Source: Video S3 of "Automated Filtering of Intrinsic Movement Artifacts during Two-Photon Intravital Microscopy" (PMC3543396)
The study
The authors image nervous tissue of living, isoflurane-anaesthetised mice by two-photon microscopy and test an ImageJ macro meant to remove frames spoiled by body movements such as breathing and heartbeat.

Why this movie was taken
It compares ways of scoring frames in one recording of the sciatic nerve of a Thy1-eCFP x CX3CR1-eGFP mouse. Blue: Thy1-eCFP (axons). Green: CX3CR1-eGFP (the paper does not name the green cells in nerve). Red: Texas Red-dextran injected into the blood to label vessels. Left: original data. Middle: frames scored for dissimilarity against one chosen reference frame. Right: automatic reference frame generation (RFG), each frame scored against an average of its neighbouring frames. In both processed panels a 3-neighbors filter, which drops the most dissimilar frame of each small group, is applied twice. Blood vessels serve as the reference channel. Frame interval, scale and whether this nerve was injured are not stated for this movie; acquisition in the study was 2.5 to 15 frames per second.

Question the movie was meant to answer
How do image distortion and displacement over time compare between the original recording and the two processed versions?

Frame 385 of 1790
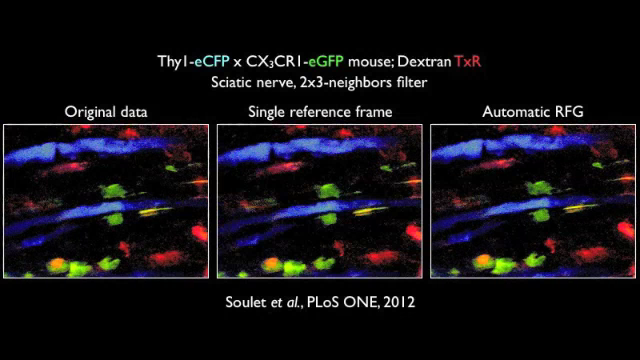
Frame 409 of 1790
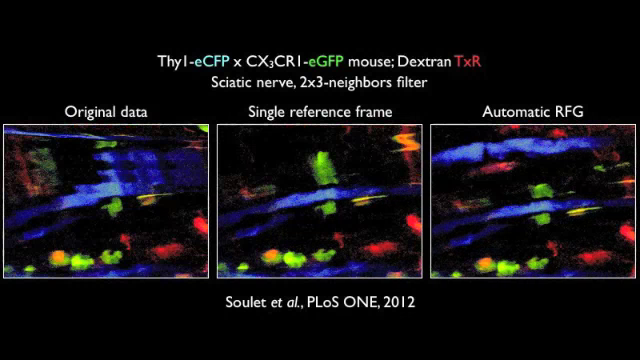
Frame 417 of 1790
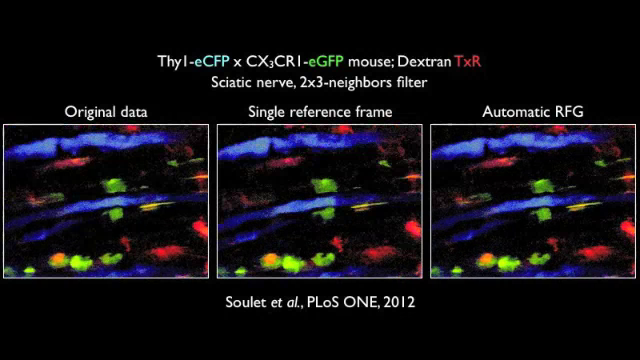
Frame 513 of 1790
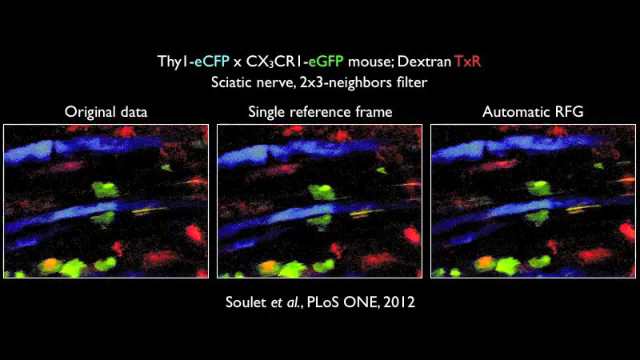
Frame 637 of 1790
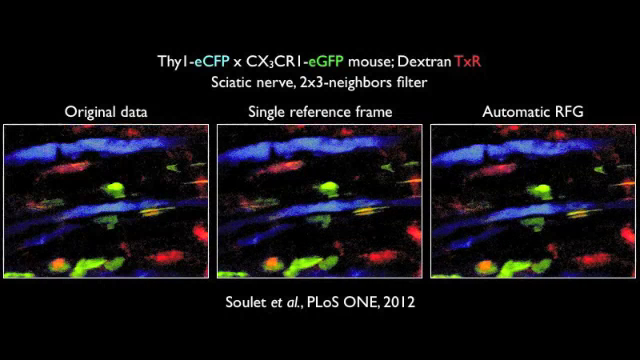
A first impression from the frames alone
The partner cell below the axon appears to migrate along it, opposite to its neighbours, then stop. Seen: up to about frame 417 the partner sits under the far end of the bright eCFP segment, facing the cell above. It lies progressively further back along the axon at 559, 660, 762, 965 and 1066. By about 1218 it is near the segment's other end, where it stays to 1777. The shift relative to the upper-axon gap is roughly half the bright segment's length, larger than the net travel of the cell above. Inference: this is slow crawling along the axon surface, in the direction opposite to the lower middle cell. My notes described only thinning and rounding and the summary said cells mostly keep their posts, so this corrects them. Opposed travel by cells a short distance apart argues against one shared tissue slide or one shared gradient. Progressive appearance of a tilted cell through the section remains possible.

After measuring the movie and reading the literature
Immune cell crawls along a living nerve fibre
In one recording of a living mouse's sciatic nerve, one of four tracked green immune cells appears to creep about two body lengths along the side of a nerve fibre and then stop, while marked landmarks around it barely shift.

What cannot be settled comes first. This is one cell in one optical plane, with no scale or clock, and the test that would decide, a timed z-stack, does not exist here.

The first reader's observation holds for 1 of 4 tracked green cells. With the image locked to the central fibre, the cell beneath it sits at x = 110.6 px at frames 200-300, 88.9 at 900-1000, 73.8 at 1200-1250 and 70.4 at the end: about two body lengths, then a stop. Landmarks shift by -0.3 to +5.6 px, mostly the other way. All three panels agree, so the frame filter did not make it.

It looks like crawling. Front and rear both travel, 9-13 px from the fibre's midline; the cell spreads a leading sheet, trails a tail, thins, and rounds up where it stops.

The serious rival is a fixed, tilted cell revealed as focus drifts. Drift is real, and the cell dims. I built a focus index from landmarks away from the cell. Two results support crawling: the index has finished changing by frame 1000 while the cell goes on for another third of its path, and frames with the same index still show the cell shifted by -7.5 to -13.2 px. One goes against: between frames 400 and 1000, quick changes in the index do move the apparent position (r about -0.75), enough for roughly 5 of the 40 px. Early original frames never show green at the later place, but few of them sampled other depths. In the other nerve recording a cell fades with a 7 px apparent shift and no sustained travel, so 0 of 1 repeats. I put crawling at 0.8 and a tilted cell at 0.15.

The opposed-neighbours claim must be narrowed. The upper cell goes left, right and left; the lower middle cell moves right only to about frame 600.

An earlier event, seen once: at frames 1-200 green lobes lie on both sides of the fibre, and the near one vanishes as the far one grows. Squeezing round the fibre is an inference, about even odds.

The paper uses this recording only to score frames; Figure 2d shows the early phase without comment, and Fig S1c shows only the set-up and a still volume. The nearest opened paper shows leukocytes reaching degenerating zebrafish nerves. What is left as new is one cell's measured path along one mouse fibre. Moving phagocytes in nerve are expected, so this is a new case of a known kind; cause, cell type and guidance are untested.

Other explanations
(1) Fixed tilted or elongated cell revealed by slow focus drift: about 0.15. For: real drift, dimming of the partner, fast correlation with the focus index, a 7 px apparent shift in drifting S1. Against: travel continues while the index is flat or reversing, shift at matched index, front and rear both move, stop by about 1275 while vertical drift goes on from about 10 to 16 px. Not excluded without z-stacks. (2) Two cells, one fading as another appears: about 0.03; the kymograph is one continuous band with a dim overlap near 1000-1200. (3) Tissue slide, stretch or registration error: about 0.02; landmarks and three panels. (4) Filtering artefact: under 0.01; present in the original panel. Within migration, a cell inside an unfilled capillary beside the axon (about 0.05) is not excluded; no dextran lines the track.

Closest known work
Nearest opened: PMC3780720 (passages): zebrafish lysC:GFP leukocytes migrate to and contact degenerating lateral-line axons in live imaging. Same: leukocytes moving at a peripheral nerve in vivo. Different: fish, axotomy, population counts in the passages read. Left as new: one CX3CR1+ cell's path along an identified fibre in mouse sciatic nerve, measured against landmarks. Others opened (passages): PMC13336950, mouse sciatic window with Schwann-cell shifts and mobile YFP+ cells in a conduit; PMC5332504, CX3CR1-GFP monocytes crawling inside spinal-cord vessels; PMC4521583, lung monocytes and macrophages at about 2-10 um/min; PMC8520251, RhoA and macrophage migration in injured nerve. PMC3543396 (source, opened): same pixels, no cell tracking. Not opened: PMC8221108, PMC7957880. All ten searches were used; absence from them is not proof.

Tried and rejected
First registration clipped at 14 px of drift, replaced by wider local registration. Axon registration as the cause: checked against the gap and six landmarks. Filtering as the cause: three panels. Single-feature focus proxies: intensity |r| up to 0.28; the gap offset gave r = -0.75, expected because it is subtracted from partner position. The combined focus index gave r -0.78 and -0.73 in two windows, 0.15, 0.01 and -0.14 in three others; kept as evidence against. The first S1 measurement included caption text in the crop and is replaced by a check. No conversion to um/min.

